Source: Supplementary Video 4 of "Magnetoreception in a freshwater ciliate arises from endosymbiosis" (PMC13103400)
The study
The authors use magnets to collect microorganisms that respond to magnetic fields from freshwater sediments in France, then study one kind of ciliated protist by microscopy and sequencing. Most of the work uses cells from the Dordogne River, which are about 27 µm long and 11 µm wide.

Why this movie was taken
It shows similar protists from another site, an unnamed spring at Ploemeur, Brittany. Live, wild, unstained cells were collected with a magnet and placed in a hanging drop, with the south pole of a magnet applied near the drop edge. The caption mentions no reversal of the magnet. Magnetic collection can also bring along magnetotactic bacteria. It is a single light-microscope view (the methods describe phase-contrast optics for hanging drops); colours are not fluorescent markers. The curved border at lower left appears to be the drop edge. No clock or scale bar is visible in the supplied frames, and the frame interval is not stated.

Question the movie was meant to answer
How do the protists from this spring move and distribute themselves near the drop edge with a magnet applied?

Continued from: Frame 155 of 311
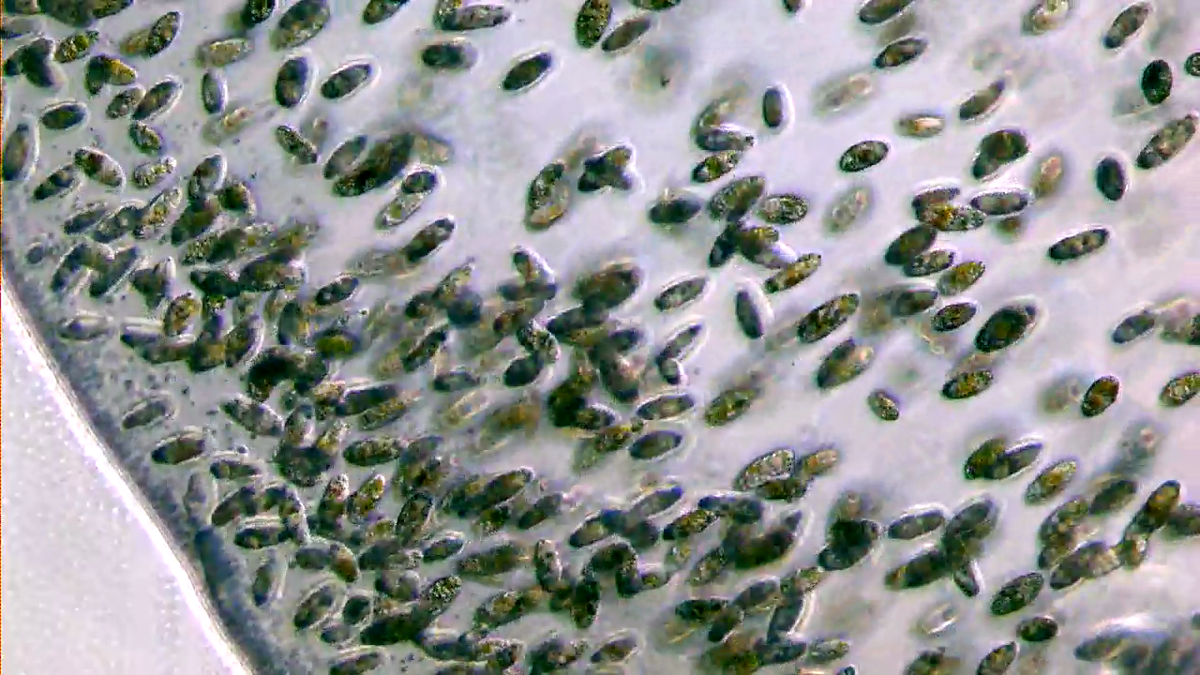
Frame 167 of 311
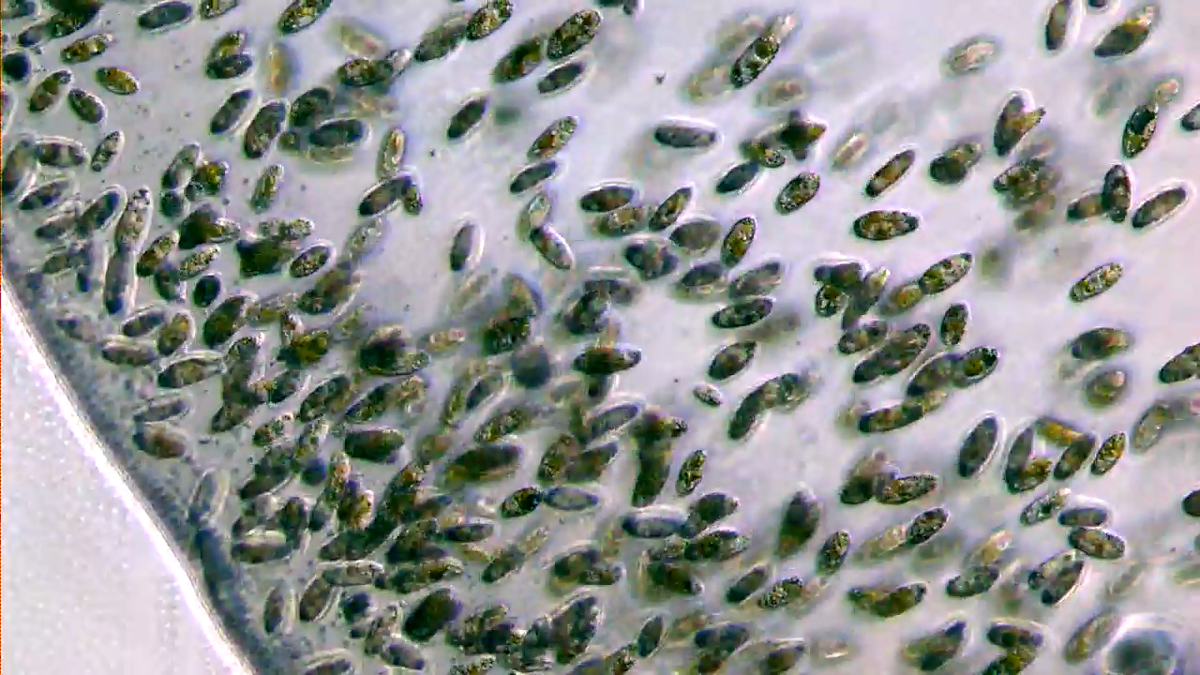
The protists continue two-way traffic along the shared tilt, and neighbours can pass without joining. In the open water, a granular cell leaves the knot's margin and swims inward for over two body lengths, while another advances more than a body length edgeward beside it. At such close range the two probably experience nearly the same field and oxygen level, so their headings probably depend on each cell's own state. The edgeward one looks to be the dark cell that swam inward before it stalled, now seen in different focus. If so, the direction is a swimming state that a cell can switch, and fixed differences in magnetic polarity are not needed. A speck farther inside barely moves, which again favours ciliary propulsion.

Nearer the crowd, a darker cell brushes a small pale one and continues inward, while the small cell creeps less than a body length. A narrow cell travels roughly parallel to the edge, so the axis is not obligatory.

The old knot spreads into separate cells while another forms deeper inside, supporting transient encounters. Beside the upstream edge, cells move back into the emptied strip, so the retreat from the border is reversible.

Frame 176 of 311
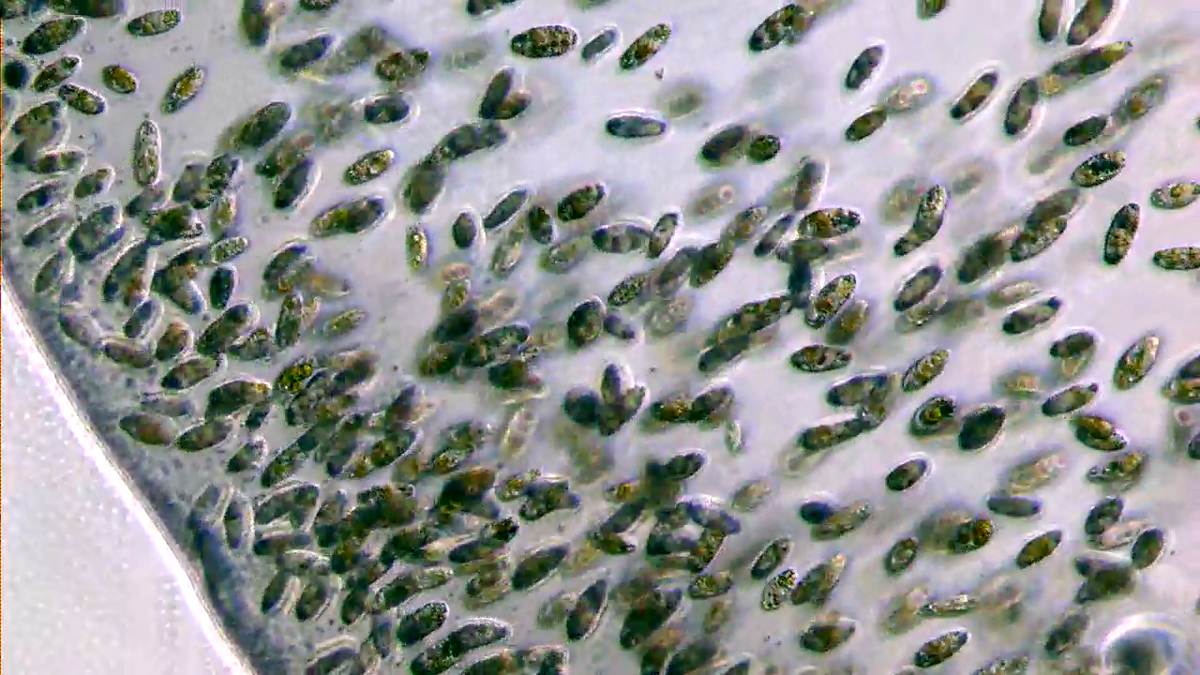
The protists keep pairing a shared axis with independent courses, and side-by-side contact does not bind them. In the interior, several cells briefly form a row roughly parallel to the drop edge, with many of their long axes lying across the row toward the edge. Within a few frames they separate, although one granular cell stays almost in place. A field that aligns nearby swimmers could create such a row, as could chance overlap in depth. Its quick break-up argues against adhesion or strong magnetic attraction between cells.

Just beyond it, a granular cell swims edgeward along its long axis for about one body length. A small, pale cell instead turns across the common tilt and creeps roughly parallel to the edge; it may be another protist or one with little magnetic moment. A distant speck barely moves, so ciliary thrust remains the better explanation.

The band remains crowded, and cells stay in the recently reoccupied strip beside the upstream border, so avoidance of the boundary, whatever its cause, is neither complete nor permanent.

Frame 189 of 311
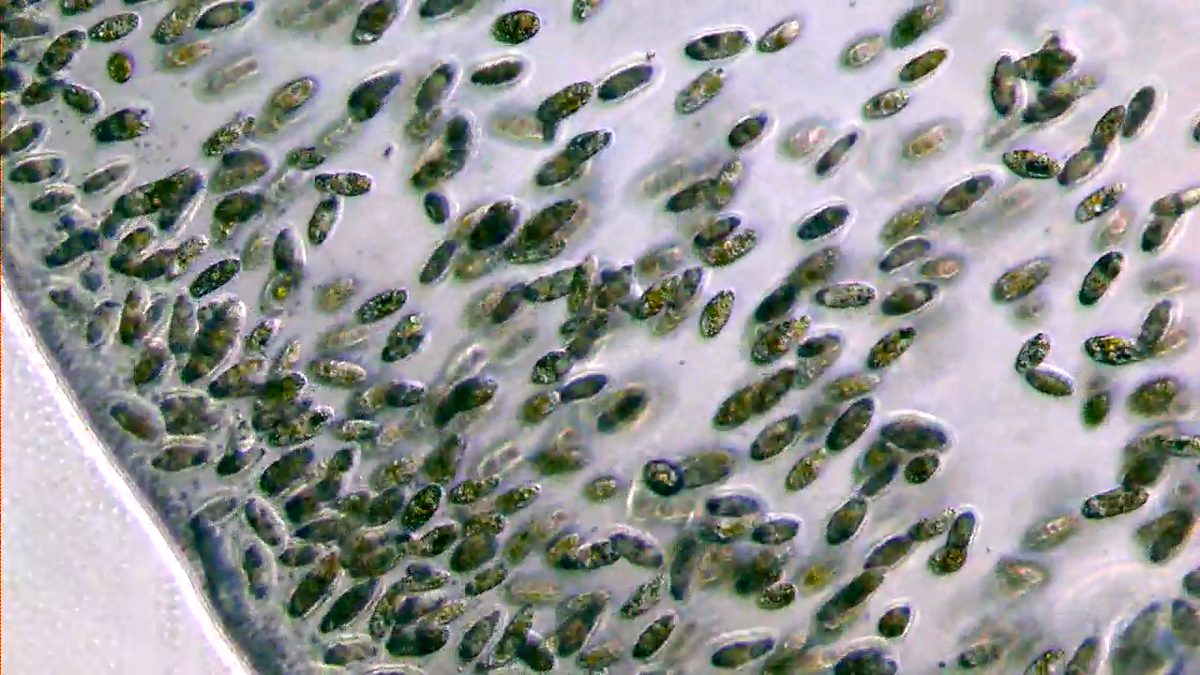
The protists still steer individually within a shared alignment. In the open water, a dark cell that began nearly across the common tilt turns into it while creeping about one body length edgeward, and another passes close beside it going inward for about two. Realignment during swimming again fits a magnetic torque, while their opposite headings show that the torque does not set one direction for all.

A compact cell, probably seen end-on, leaves a small cluster and moves nearly two body lengths roughly along the edge, still looking round. Its long axis probably points through the drop's depth, so its own steering can apparently override alignment within this plane; local flow may contribute, though a distant speck shifts only slightly, and in another direction.

Several slow edgeward swimmers converge into new knots behind the band, and deeper inside a V-shaped pair gathers more neighbours. Encounters thus keep renewing. The band stays dense, and along the middle of the border cells move in close to the bacterial fringe, so occupation of the edge shifts from place to place.

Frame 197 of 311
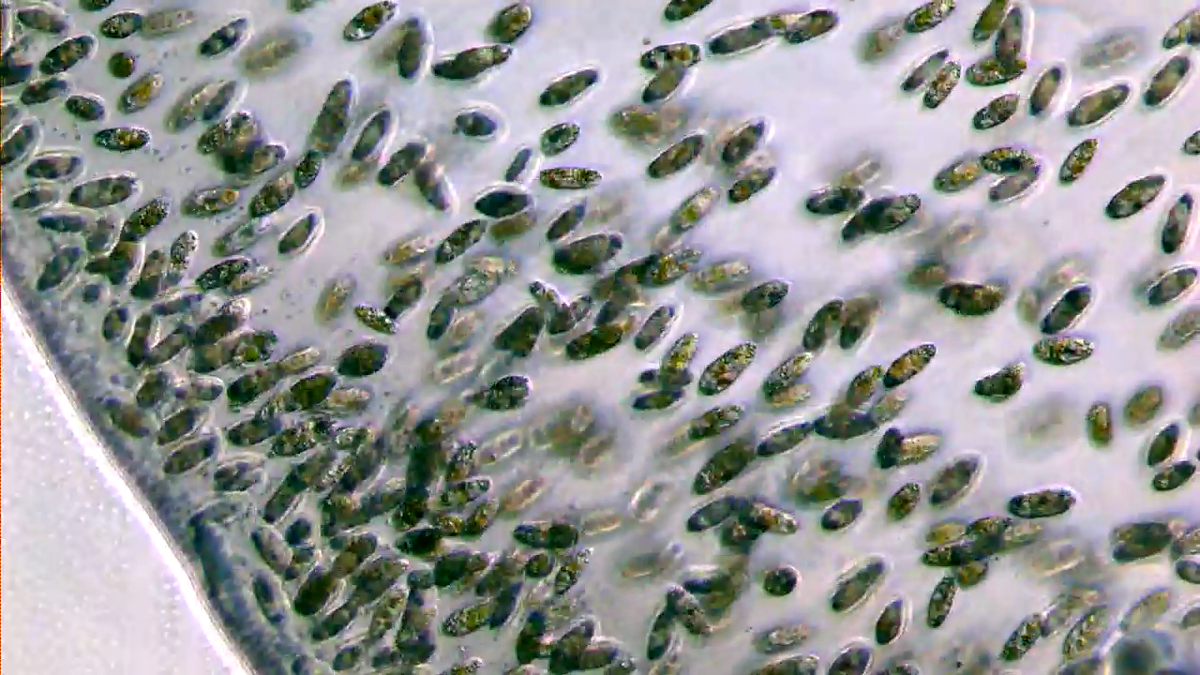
The protists keep crossing paths without binding. Behind the band, a dark cell swims inward along its long axis for about two body lengths, while a paler granular cell slips edgeward by more than one. The two briefly form a V and then part, each continuing its own way. Two specks nearby shift only slightly, so opposite ciliary propulsion again explains this better than flow.

The inward swimmer then draws up beside a second dark cell, which has turned away from the common tilt almost in place. Its turn began before the other cell arrived, so contact did not trigger it; its own steering or a weak magnetic torque are likelier. A third, granular cell keeps the shared tilt while creeping about one body length edgeward.

Deep inside, a tight knot opens into more separate cells, while overlap thickens within the crowd. Encounters therefore renew without lasting adhesion. The band remains dense, with no clear net migration either way.

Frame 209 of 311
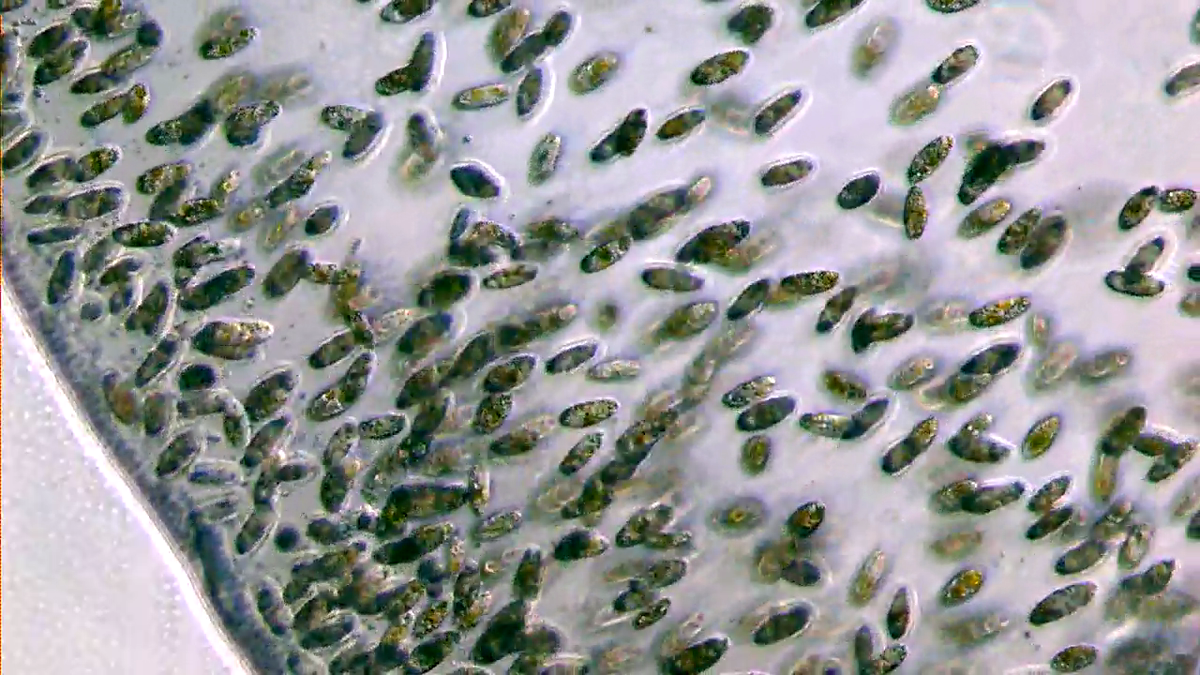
The protists show here that the shared tilt is easy to leave as well as to follow. In the open water, a granular cell swims inward along it for nearly two body lengths. A slender, spindle-shaped cell starts just behind it on a similar heading, then veers off, travelling about three body lengths at a slant nearer to parallel with the drop edge. Neighbours in much the same field thus end on different courses, which suggests self-steering that overcomes a weak torque, or a smaller magnetic moment.

Beside them, another granular cell rotates almost in place, passing through the shared tilt without stopping there. That is hard to explain by magnetic alignment alone; ciliary steering or a brush with neighbours is likelier.

The two dark cells that had drawn together now part. One swims on inward by about two body lengths into a new knot; the other barely advances but turns back into the tilt, consistent with realignment after a brief encounter. The band stays crowded.

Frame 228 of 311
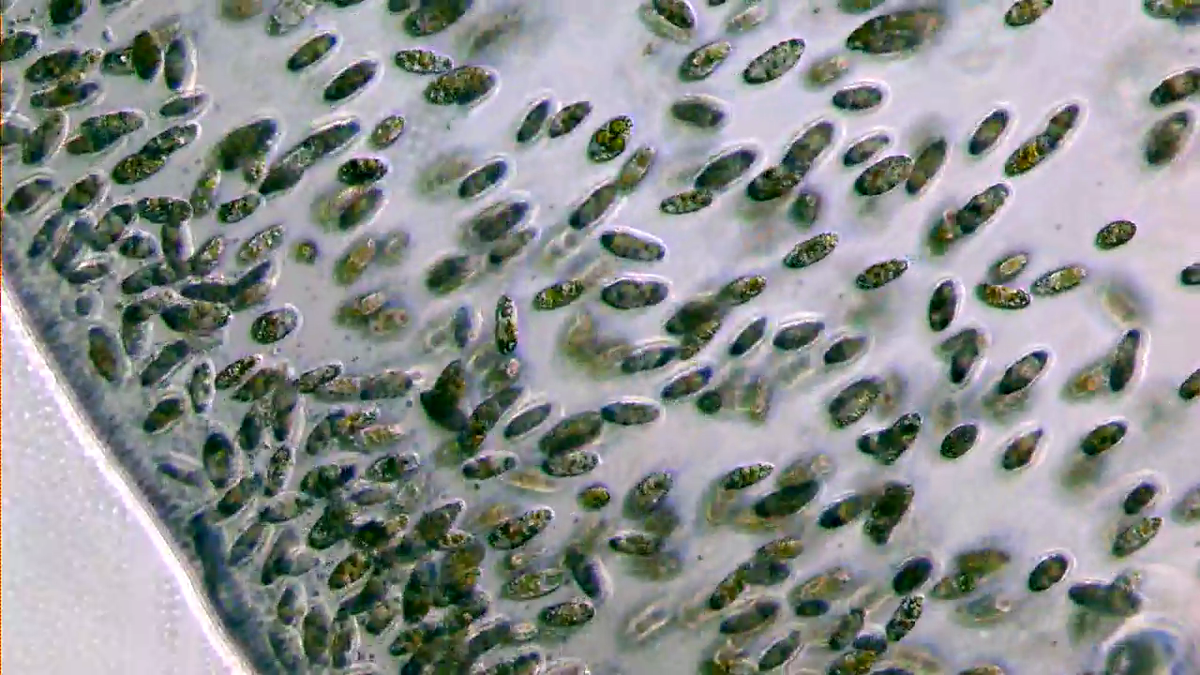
The protists now show steering and swimming as separable activities. In the open water, a dark cell first creeps inward along the shared tilt, then nearly stops and turns almost in place until it lies steeply across it. A granular neighbour, also barely advancing, swings off the tilt the other way. Slow cells turning in opposite senses in much the same field point to the cells' own ciliary steering, or to stalled cells being nudged, more than to a shared magnetic torque.

Meanwhile, another granular cell passes close by the turning dark one and swims edgeward for about two body lengths, while a nearby speck shifts slightly inward, so flow is not carrying it.

A second dark cell steadily shortens to a round outline, then blurs, so it has probably tipped end-on and changed depth. Such vertical steering can change local crowding without travel to or from the edge.

Most open-water cells keep the common tilt and the band stays dense, so alignment persists as a population bias.

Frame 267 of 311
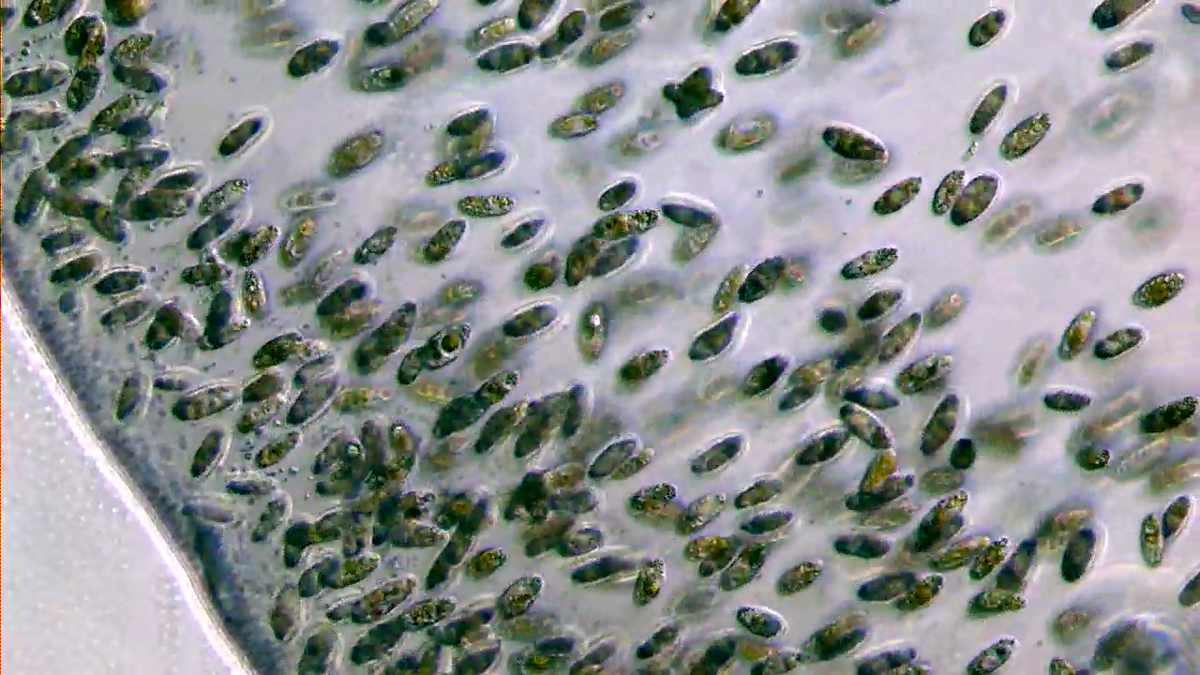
The protists now show how one cell can supply both directions of traffic. In the open water, a granular cell swims edgeward along its long axis for nearly a body length, stops for about two frames, then swims back inward for more than two body lengths while its long axis changes little. It backs away rather than making a U-turn, and the inward run is almost three times as fast as the approach. Such run-and-reverse swimming, which the video's legend describes for these protists, explains opposite headings along one axis without assuming opposite magnetic polarity. Multicellular magnetotactic prokaryotes make comparable back-and-forth excursions along field lines, often near an oxygenated drop edge [PMC11480751]; whether oxygen triggers these reversals is a guess.

Along the middle of the border, packed cells give way to separate swimmers with fine particles visible between them. The crowd is looser there, so my repeated description of a uniformly dense band no longer fits. Reversals near the edge would contribute, but exchange in depth or along the edge could too.

Deeper inside, swimmers converge into an overlapping chain, several of them steeply across the tilt, and the chain then opens. The common axis persists throughout, so it does not depend on packing against the edge.

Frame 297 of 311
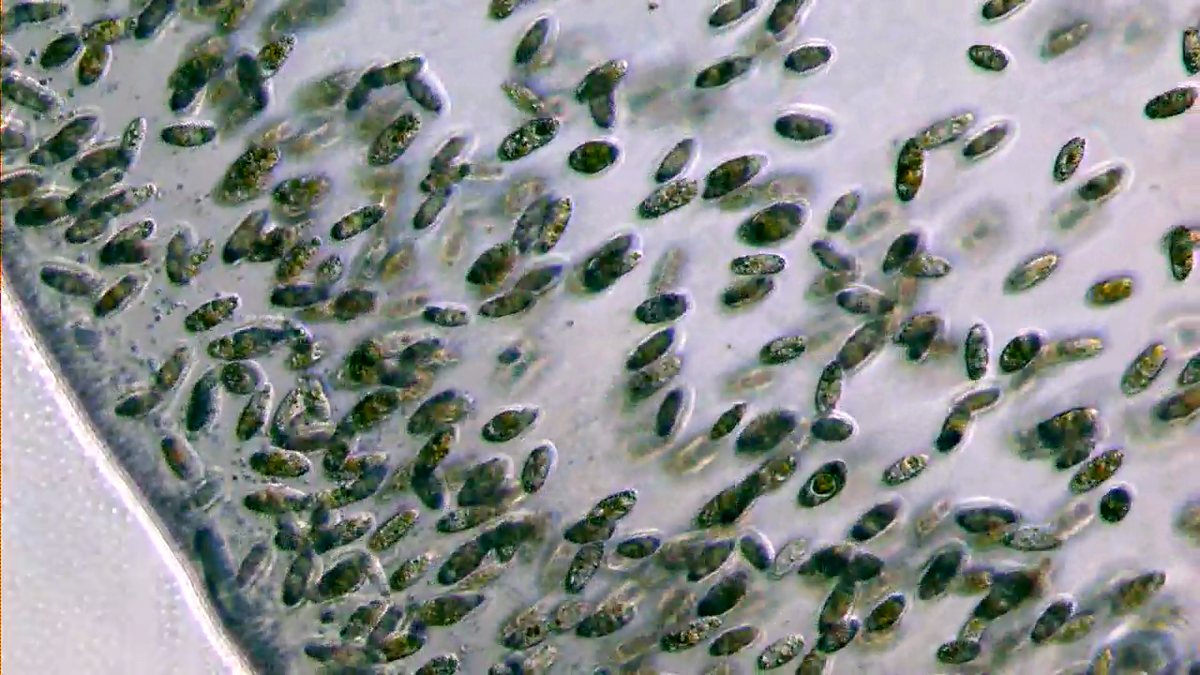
The protists still share an axis without sharing a direction. The clearest swimmer, a cell with a ring-like inclusion, leaves the margin of the crowd and heads steadily inward along the common tilt for more than four body lengths. It passes a coarsely granular cell creeping edgeward by about two, while a nearby speck hardly shifts, so each is probably driven by its own cilia.

Farther inside, a dark cell that starts across the tilt turns through it almost in place and stops nearly upright against it, staying there with little advance. A strong magnetic torque should have held it as it passed through alignment, so this cell probably steers itself or has a small or oblique magnetic moment.

The overlapping cells just behind the edge crowd thin into clearer water, while a loose chain with several steeply angled members forms deeper inside. Crowding is thus still being redistributed, with no clear net migration toward or away from the edge.

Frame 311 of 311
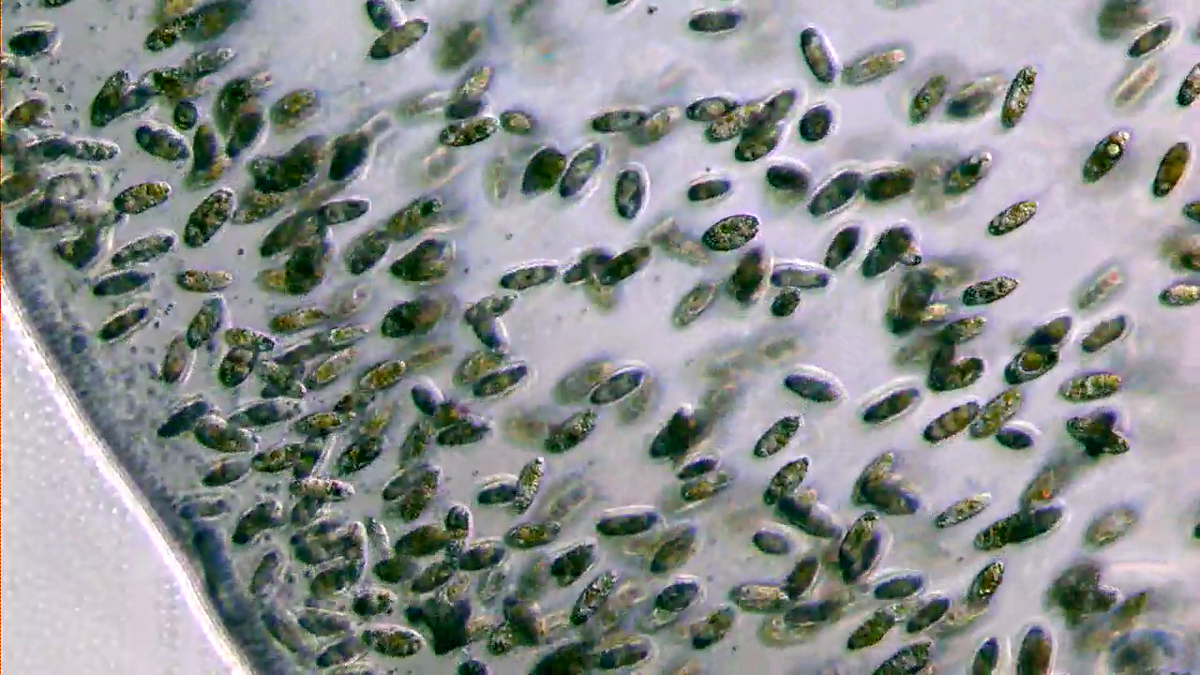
The protists end the movie still sharing an axis but not a destination. In the open water behind the crowd, two dark cells from a broken file swim inward along the common tilt for about two body lengths, while a granular cell creeps edgeward by less than one. A Y-shaped knot in the interior lasts only a few frames: one dark member leaves inward and a paler granular one slips edgeward, blurring as it changes depth. This again indicates independent propulsion and encounters without binding.

The cell standing across the tilt holds that angle with little advance until neighbours overlap it, so misalignment can persist without contact. It may be pressed to a surface or weakly magnetic.

The crowd remains near the edge, sparse beside the middle of the border but filled against its upstream stretch. The movie therefore fits ciliary swimmers that share a probably magnetic axis and run back and forth along it, not a one-way pull. Because an oxygen gradient could run along the same line, only reversing or removing the magnet would separate the two.

